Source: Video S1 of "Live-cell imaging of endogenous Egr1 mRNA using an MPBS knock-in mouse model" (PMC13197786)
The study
The authors made a mouse in which the endogenous Egr1 gene carries 12 pairs of MS2 and PP7 binding sites in its 3' untranslated region, and use fibroblasts from it to follow Egr1 RNA in living cells.

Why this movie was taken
To view the Egr1 gene's response to serum directly. The cell is an SV40-immortalized mouse embryonic fibroblast (Egr1-MPBS) constitutively expressing MCP-GFP, which binds the MS2 loops in Egr1 RNA; unbound MCP-GFP gives diffuse background. Tagged RNA appears as spots; sites of transcription and single RNAs are told apart by brightness and location. Cells were starved of serum overnight, then given 15% serum, with imaging started immediately after. Single grayscale panel, wide-field, one z-stack every 90 s (0.5 µm steps; probably shown as a projection). Contrast is set for the nucleus. Clock in min:s, 00:00 to 67:30. Scale bar 10 µm.

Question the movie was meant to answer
How does the Egr1 RNA signal in the nucleus behave over time after serum is added?

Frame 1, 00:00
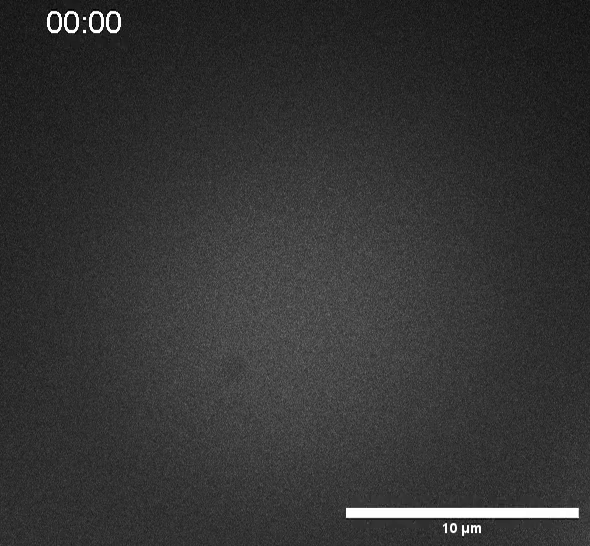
Egr1 is an immediate-early gene, held nearly silent in a quiescent fibroblast but poised to fire without new protein synthesis. In fibroblasts generally, serum growth factors and lipids activate Ras–ERK and Rho signalling within minutes; ERK phosphorylates Elk-1-type factors, which sit with SRF at serum response elements beside the Egr1 promoter, and RNA polymerase II is released into a burst of transcription. In this knock-in cell, each transcript carries MS2 loops in its 3' untranslated region, so MCP-GFP can mark it only once polymerase has reached the end of the gene. Several nascent RNAs on one allele should therefore make a bright, nearly fixed spot, while released single RNAs should be dimmer and mobile. The experiment asks when the alleles switch on, how long they stay active, and what happens to the RNA afterwards.

At 00:00, just after serum, this frame cannot show whether Egr1 is still in its starved state. MCP-GFP forms only a broad glow, strongest over the presumed nucleus, and no nuclear edge can be made out, so the cell is out of focus. Defocus this strong would spread even a clear transcription site into the background, so the absence of spots is not evidence of silence.

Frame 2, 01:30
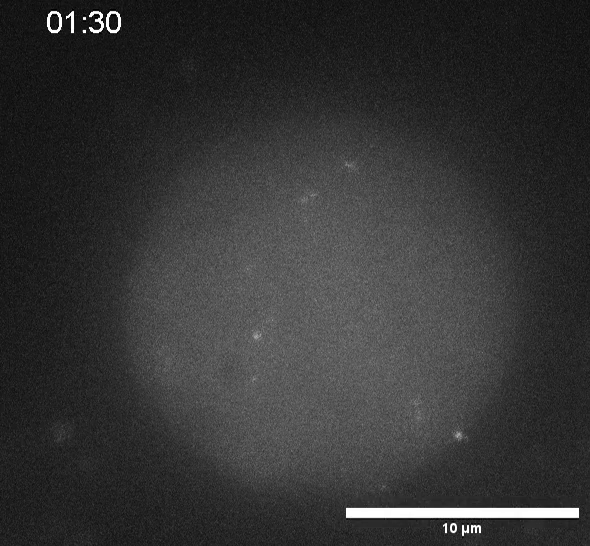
The nucleus already holds Egr1 RNA 90 s after the clock starts. MCP-GFP marks two compact spots, one in the interior and one at the nuclear edge, plus several fainter, partly smeared ones. The compact pair could be the two alleles beginning to fire, but only persistence in place would show that. The smeared spots are probably single released RNAs that moved while the z-stack was taken.

This is very early for a serum response. Signalling has to reach the promoter, and polymerase then needs roughly a minute or more to transcribe several kilobases before the MS2 loops emerge. Some of these RNAs may therefore be left over from basal transcription during starvation, or serum may have acted for a little longer than the clock suggests. With the nucleus only now in focus, the movie cannot tell whether they were already there at 00:00.

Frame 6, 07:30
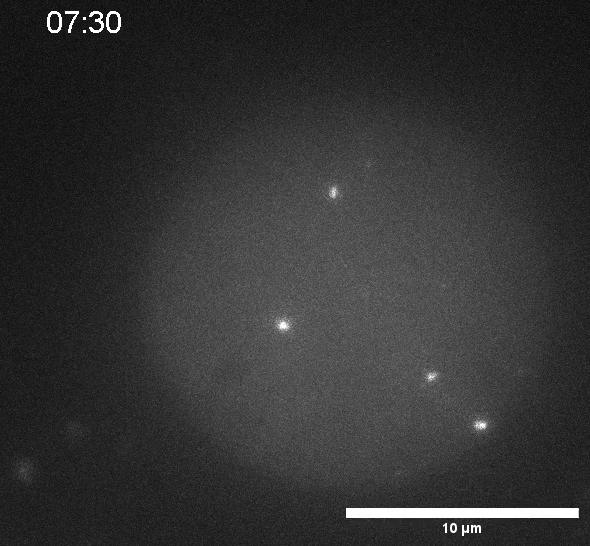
The Egr1 alleles are now firing in response to serum. Four MCP-GFP spots hold roughly the same arrangement in the drifting nucleus, as gene loci should, and most of their brightening comes after 04:30. The interior and nuclear-edge sites clearly intensify by 06:00, while the other two strengthen mainly by 07:30. The nuclear background does not rise with them, so nascent RNAs are probably accumulating at each gene as polymerases enter faster than finished transcripts leave. A lag of about five minutes fits ERK/SRF activation plus elongation to the 3′ loops.

My earlier idea of two alleles now looks wrong: there are probably at least four active copies, at least two of which were near smeared spots I read as released RNAs. SV40-immortalized fibroblasts are often polyploid, and sister chromatids would normally lie closer together than these sites, which are about 3 µm or more apart. Only a few faint specks lie elsewhere in the nucleus, so little released RNA is detectable yet.

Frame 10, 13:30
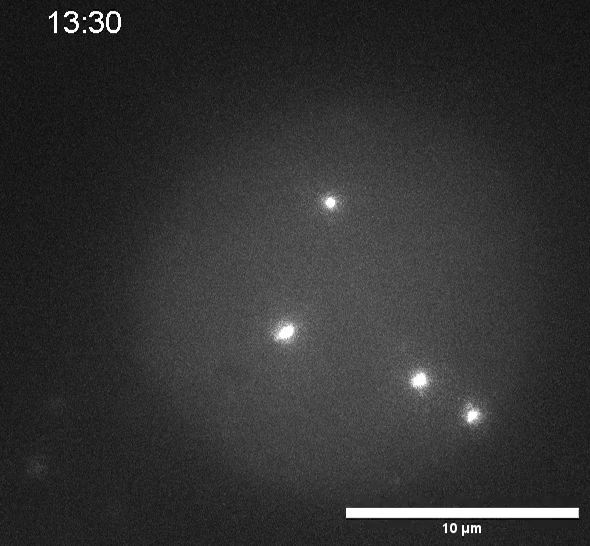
All four Egr1 sites are still building up RNA, so serum has produced sustained transcription rather than one brief pulse. Each copy follows its own course: the central one intensifies throughout, and its neighbour nearer the edge climbs from weakest to among the strongest. The nuclear-edge site gains steadily in every frame and roughly doubles its signal between 07:30 and 13:30. The remaining interior site more than doubles by 09:00 and then stays about level. Shared serum signals probably set the timing, while initiation and release at each gene vary locally.

Because the loops lie near the 3′ end, each nascent RNA is labelled only late in its synthesis. Sites this bright imply dense polymerase traffic, slow release of finished RNA, or both. The central site's lasting elongation could reflect a stretched locus or close sister copies, though brightness and motion could also distort it.

Released RNA remains scarce, apart from a faint speck beside the edge site at 10:30. Rapid movement and slight nuclear dimming, perhaps from bleaching or defocus, could hide more.

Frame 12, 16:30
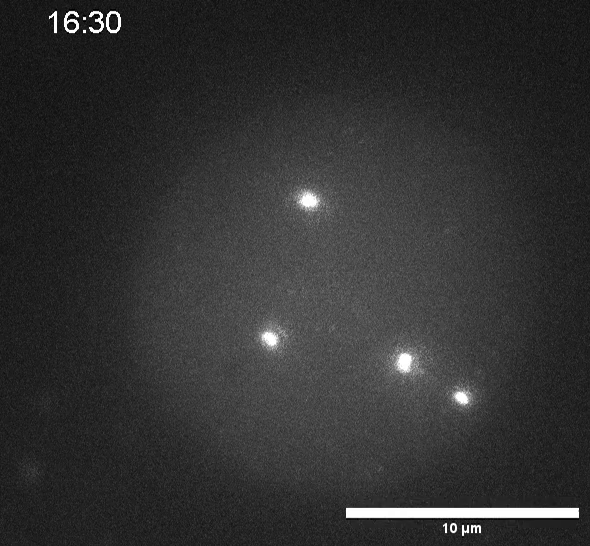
Serum-driven transcription of Egr1 is still strong at all four copies, but they no longer all gain RNA together. The interior site farthest from the edge site strengthens most, growing larger and brighter by 16:30, and the edge site's neighbour stays strong. The central site becomes more compact and slightly dimmer, while the edge site weakens at 15:00 and is back to its earlier load by 16:30. Each gene's nascent RNA pool probably fluctuates as polymerases initiate and finished transcripts leave in irregular groups.

Release is now somewhat easier to see: at 15:00, MCP-GFP marks dim specks beside the edge site and between it and its neighbour, and a few others lie elsewhere in the nucleus at 16:30. These are probably single Egr1 RNAs, though their origin cannot be traced at 90 s intervals.

The central site changes orientation, bends and then compacts within 3 minutes, so its elongation is not a fixed feature. A flexible locus, a departing RNA cluster or motion during the z-stack could explain this.

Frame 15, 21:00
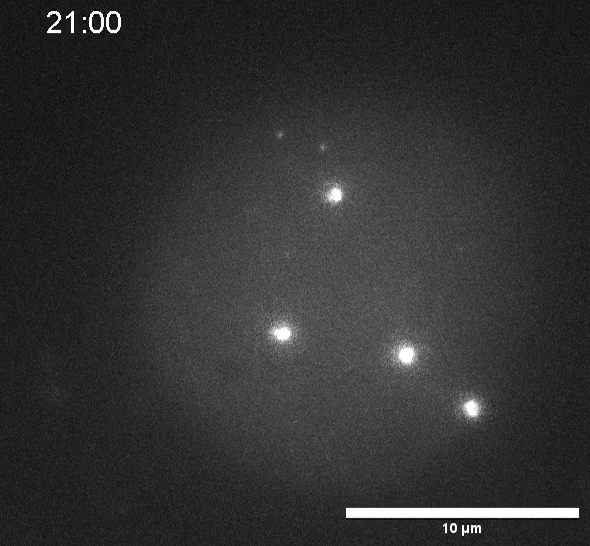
All four Egr1 copies now hold a large nascent RNA load, so transcription looks closer to a plateau than a rise, with initiation roughly matching release. The edge site recovers the most, and its core is larger by 21:00. The interior site farthest from it broadens at 18:00, then shrinks to a smaller core. Since the spot centres look clipped, slow gains could be hidden.

Release is clearer than before. MCP-GFP marks two dim specks beside the central site at 18:00, some around the far interior site at 19:30, and two between that site and the nearby nuclear edge at 21:00. These are probably single Egr1 RNAs dispersing by diffusion, which in other cells can cover several micrometres in 90 s. Few are visible at once, so they probably blur, leave the nucleus or decay rather than pile up.

The far interior, edge and neighbouring sites each elongate in turn and then compact, so transient stretching is not peculiar to the central site. Briefly resolved sister copies, local chromatin movement or departing RNA remain possible.

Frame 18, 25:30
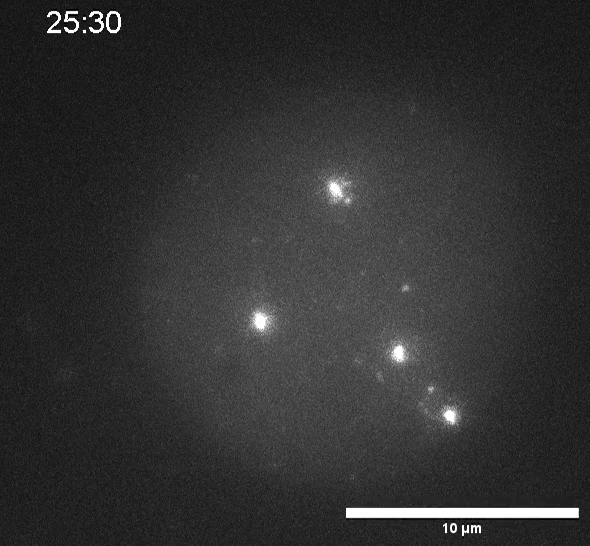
The active Egr1 copies are now shedding RNA more visibly, so the balance at some sites may be tipping from filling toward release. MCP-GFP marks a particle about 0.6 µm from the edge site's neighbour at 22:30, then one about 1.8 µm away at 24:00 and 2.8 µm at 25:30. A single particle could have made that trip, but it would be slow for a free mRNA, so different RNAs seen in turn are equally possible.

The far interior site stretches at 24:00 with specks alongside, then by 25:30 has a smaller core ringed by several particles. This supports departing RNA as one cause of the earlier elongation, more than sister copies alone. Particles also appear between the neighbour and the edge site, whose cores are both somewhat smaller by 25:30.

The central site stays bright and compact, without obvious satellites, so release still looks local to each gene. Initiation evidently continues, since every site keeps a bright core.

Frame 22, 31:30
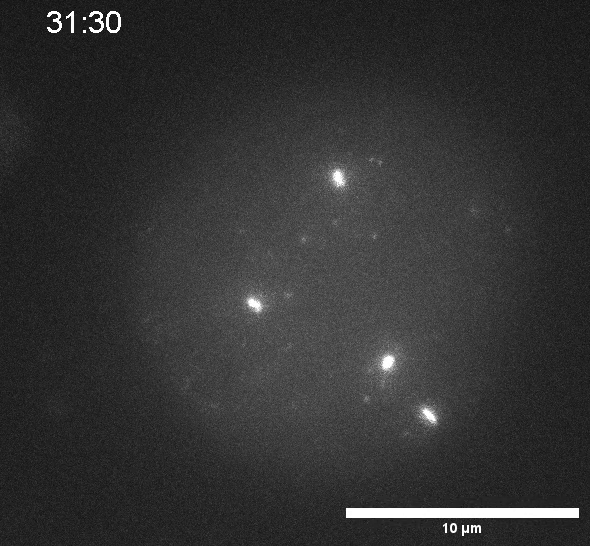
The Egr1 copies have passed their peak load, and more released RNA now lies in the nucleus. All four drop between 25:30 and 27:00, to about three quarters of their combined 22:30 signal, and three then hold roughly steady. The nuclear MCP-GFP background falls by less than a tenth, so bleaching is too small an explanation, though a depth shift may contribute. Countable particles rise from about eight at 25:30 to nine to fourteen in each frame since, some beside the far interior site and, by 31:30, 2–3 µm from it. Release has probably outpaced the supply of new transcripts for a while.

The central copy falls furthest. Its core is weak and uneven at 28:30 and 30:00, beside a faint cloud and dim particles, while its neighbours do not dim in step. By 31:30 the core is compact and brighter, yet the site and its surroundings within about 1 µm hold hardly more RNA than at 30:00, roughly two thirds of the 25:30 amount. RNA or chromatin has probably drawn together again, so rapid refilling by new polymerases is not shown.

The edge site is repeatedly elongated, still without a clear cause. The tipping toward release at 25:30 has thus become a lower, shared level, though every site still holds a bright spot and this is not shutdown.

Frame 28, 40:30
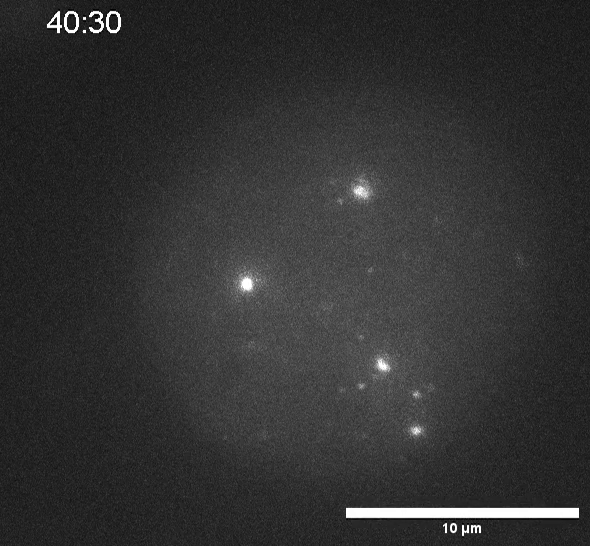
Serum-driven Egr1 transcription is winding down unevenly. The four sites together fall from about three quarters of their 22:30 signal to under 60% by 40:30, nearly all of it after 36:00. The edge site loses most, to about half its 31:30 load by 37:30, and ends as a small dim spot. Its neighbour loses about a third after 36:00, and the far interior site becomes weaker and more diffuse. The central site goes the other way: it is stretched and lobed at 36:00 without losing RNA, then gains about a quarter on its 31:30 load by 39:00. Bleaching or fading serum signals alone therefore cannot explain the losses. Fewer polymerases are probably entering some copies while finished RNAs keep leaving; in cardiomyocytes ATF3, also induced through ERK, suppresses Egr1 [PMC4014390], and similar feedback could act here.

The edge site's elongation resolves at 33:00 into two foci about 0.7 µm apart, which accounts for part of its loss. A companion is seen in every later frame, 0.6–1.9 µm away and about three times as bright as a typical free particle. The variable gap favours a released RNA cluster, though a resolved sister copy remains possible.

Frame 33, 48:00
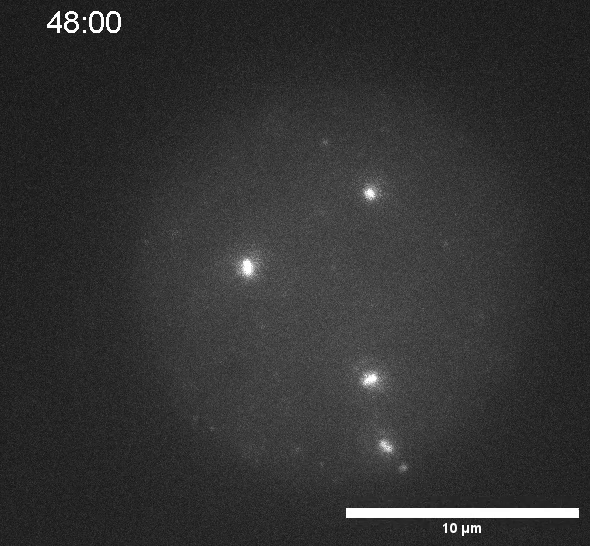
The winding down pauses, and two of the four Egr1 copies partly refill. The edge site's neighbour regains about a third of its signal by 48:00, and the edge site gains about a quarter from 45:00 onward, though it stays the weakest. The far interior site becomes compact again from 42:00 but holds slightly less RNA by 48:00, and the central site, brightest throughout, sustains its load. Together the sites stay near 60–65% of their 22:30 signal, so the earlier losses are halted rather than undone. Polymerases are probably still arriving in irregular groups.

The four copies turn together by roughly 10° about the nuclear centre, continuing a slow turn under way since about 21:00, as expected if the whole nucleus rotates, which is common in fibroblasts.

The edge site's companion is seen in every frame, about 0.9–1.2 µm away and of nearly steady brightness, but it swings round the site far more than that rotation explains. This persistence weakens my preference for freely released RNA; a mobile sister copy or a retained RNA cluster fits better. Another dim speck lingers about 3 µm from the far interior site after 43:30, perhaps a confined RNA. The particles between the edge site and its neighbour thin out by 48:00.

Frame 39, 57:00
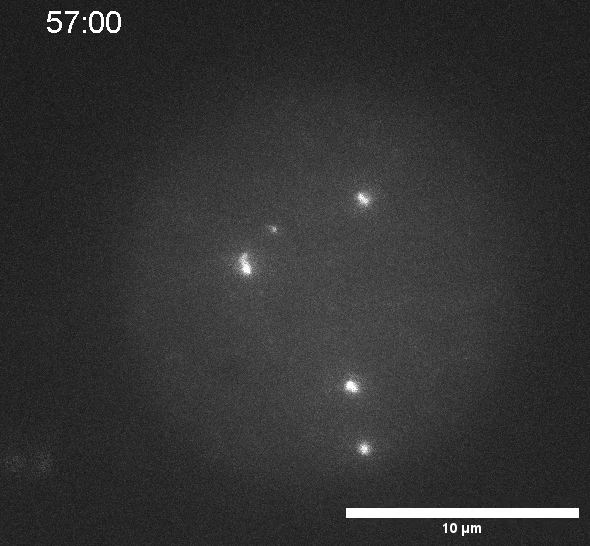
All four Egr1 copies are still transcribing nearly an hour after serum, but after 52:30 they lose RNA again, most clearly at three of them. The central site ends about a quarter below its 48:00 load, stretched into a bent, two-lobed shape. Its neighbour toward the edge climbs until 51:00 and then loses almost a third, and the far interior site peaks at 52:30 before weakening. The edge site fluctuates: it spreads and fades at 51:00 and 54:00, then becomes compact and somewhat brighter by 57:00. The nucleus is no hazier at 57:00 and its background hardly changes, so defocus or bleaching is an unlikely cause, and initiation is probably thinning. Released RNA is becoming scarce too, with countable particles down from about five to one.

A bright particle wanders near the central site. MCP-GFP marks it about 0.9 µm away at 51:00, 1.2 µm at 52:30 and 54:00, 2.5 µm at 55:30 and 2.1 µm at 57:00. Its brightness stays nearly constant, at about three times a typical particle, so it is probably one slow RNA cluster, perhaps held back by chromatin.

The edge site's companion dims sharply at 49:30 and none is clear near the site by 57:00. A retained RNA cluster dispersing or a sister copy falling silent could each explain this.

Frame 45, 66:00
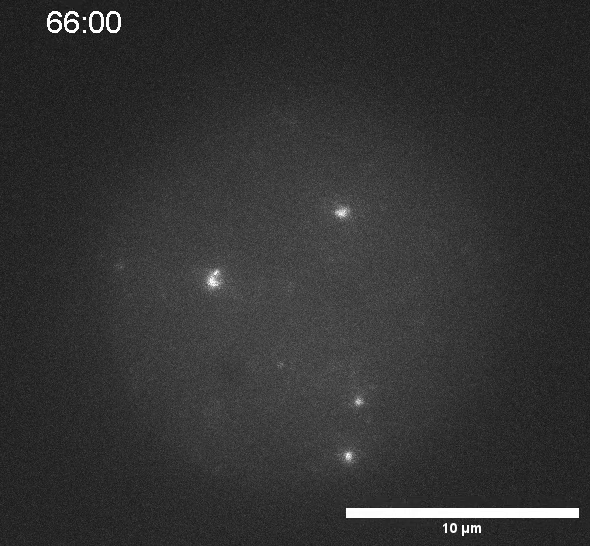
The Egr1 copies are carrying less nascent RNA just past the hour, and one gene leads the decline. The edge site's neighbour stays bright through 60:00, stretches into two lobes by 61:30, then loses most of its MCP-GFP core at 63:00 and is a small, dim spot by 66:00. As it shrinks, particles appear about 0.7 and 2 µm away at 63:00 and near 3.7 µm at 64:30 and 66:00, toward the nuclear interior. Probably a group of finished RNAs left while few new polymerases reached the 3′ loops. The edge site fluctuates but persists, and now outshines its neighbour.

The central site keeps the largest load, though it dips by 61:30 and its core then becomes broad and lobed; the far interior site weakens modestly. The nuclear background and the nuclear edge stay steady meanwhile, so bleaching or defocus is unlikely to cause these losses. Fading serum signalling is plausible, although earlier losses partly reversed.

The particle near the central site comes back inward: it lies about 2.2, 1.7, then 0.8 µm away by 61:30, and none is separate at 64:30 and 66:00, when the core is lobed. Local wandering that ends in overlap with the site fits, as do successive RNAs.

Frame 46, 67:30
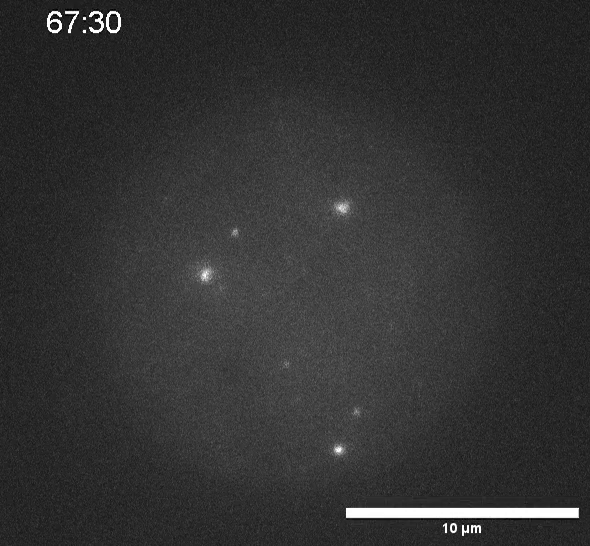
The central Egr1 copy has probably just shed RNA: its side lobe at 66:00 is gone by 67:30, its core is compact and smaller, and MCP-GFP marks a separate particle about 2.2 µm away in the direction the lobe pointed. The particle is two to three times as bright as the one lingering in the nuclear interior, so it may hold several RNAs, though depth could also explain this. It also matches the bright particle last seen within 1 µm of the site at 63:00, so the same cluster may have moved in and out again rather than being newly made.

The edge site's neighbour fades further, to about particle brightness, and moves roughly 0.7 µm against the shared drift of the other three sites. The dim spot may therefore be a leftover RNA near a gene now almost silent, rather than the gene itself, and its identification at 66:00 is uncertain.

The edge and far interior sites hold their loads in this last step, but all four copies are now well below their peaks, and together carry about a third of the 22:30 signal. Serum thus switched Egr1 on strongly within about five to eight minutes, and three of four copies still hold nascent RNA past 67 minutes, so the response is fading at every copy, at different rates and without complete shutdown.

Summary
Egr1 is poised in starved fibroblasts. In other work, serum activates ERK and Rho signalling, SRF and its partners then recruit polymerase, and feedback later limits the response. MCP-GFP marks each transcript only after polymerase passes the 3′ loops, so a bright spot reports RNA collected at a gene.

The first frame was defocused and cannot show whether Egr1 was silent. Spots were present at 01:30, perhaps partly basal transcription. Four sites brightened mostly between 04:30 and 07:30 and reached a plateau from about 16:30 to 22:30. Few released particles were visible until then. Between 22:30 and 27:00 the sites fell to about three quarters of their combined peak while particles rose to a maximum of nine to fourteen per frame; particles stayed common until about 43:30 and then declined to one to three from 57:00. The central site dimmed at 28:30–30:00, re-formed a compact core at 31:30 and regained RNA slowly until about 39:00. The edge site halved by 37:30. The total fell below 60% at 40:30, partly recovered to about two thirds by 51:00, then fell to about a third by 67:30. The edge site's neighbour collapsed from 63:00; the other three still held nascent RNA, all below half their own peak signals.

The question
After serum, nuclear Egr1 RNA concentrates at four sites within about 5–8 minutes, peaks near 20 minutes, and declines in uneven steps with a partial recovery. The movie answers this largely. Frames 04:30–13:30 show induction clearly, 22:30–28:30 show sites falling as particles multiply, 40:30–51:00 show the pause, and 52:30–67:30 show the late decline. It does not establish the starting level, because 00:00 is unusable, or the end of the response, because sites remain active. Clipped centres understate the peaks. Nuclear background over its surroundings falls by about a third after 22:30, so bleaching may exaggerate the long decline, but it is steady after 57:00 while the sites lose almost half their signal. Spot brightness cannot separate initiation from RNA release. In the study's Video S2 cell, no spot is clear before serum, the first persistent one appears at 06:00, at least four sites light up at different times, and all are nearly gone by about 60 minutes; timing of shutdown thus differs between cells, and two cells cannot show what is typical.

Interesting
1. Four well-separated sites respond, and at least four also appear in Video S2. The cell probably has extra Egr1 copies; one SV40-immortalized fibroblast line has a modal 72–78 chromosomes instead of 40 [PMC13736106]. Confidence is fairly high for four sites, moderate for the cause. DNA FISH for Egr1 and a control locus, with DNA content, would test it.

2. All four sites repeatedly stretch or look two-lobed, and in Video S2 one site resolves into a pair about 0.6–0.8 µm apart in many frames over more than 20 minutes. Replicated sister copies could explain this, since sisters part and rejoin every few minutes in late G2 [PMC6504890]; departing RNA or local chromatin motion could too. Confidence is low to moderate. A DNA label at the locus would decide.

3. RNA seems slow to leave its gene. During the plateau each site held at least about 25–35 times the signal of a typical free particle, yet only a handful of particles were visible, and brighter ones lingered within about 2.5 µm of the edge and central sites for 10–15 minutes. Finished RNA may be retained near the gene; fast blurred or rapidly exported RNA, or a sister copy for the companions, is also possible. Confidence is low to moderate. Second-scale tracking with a DNA label, dual 5′/3′ labelling and blocked initiation would distinguish these.

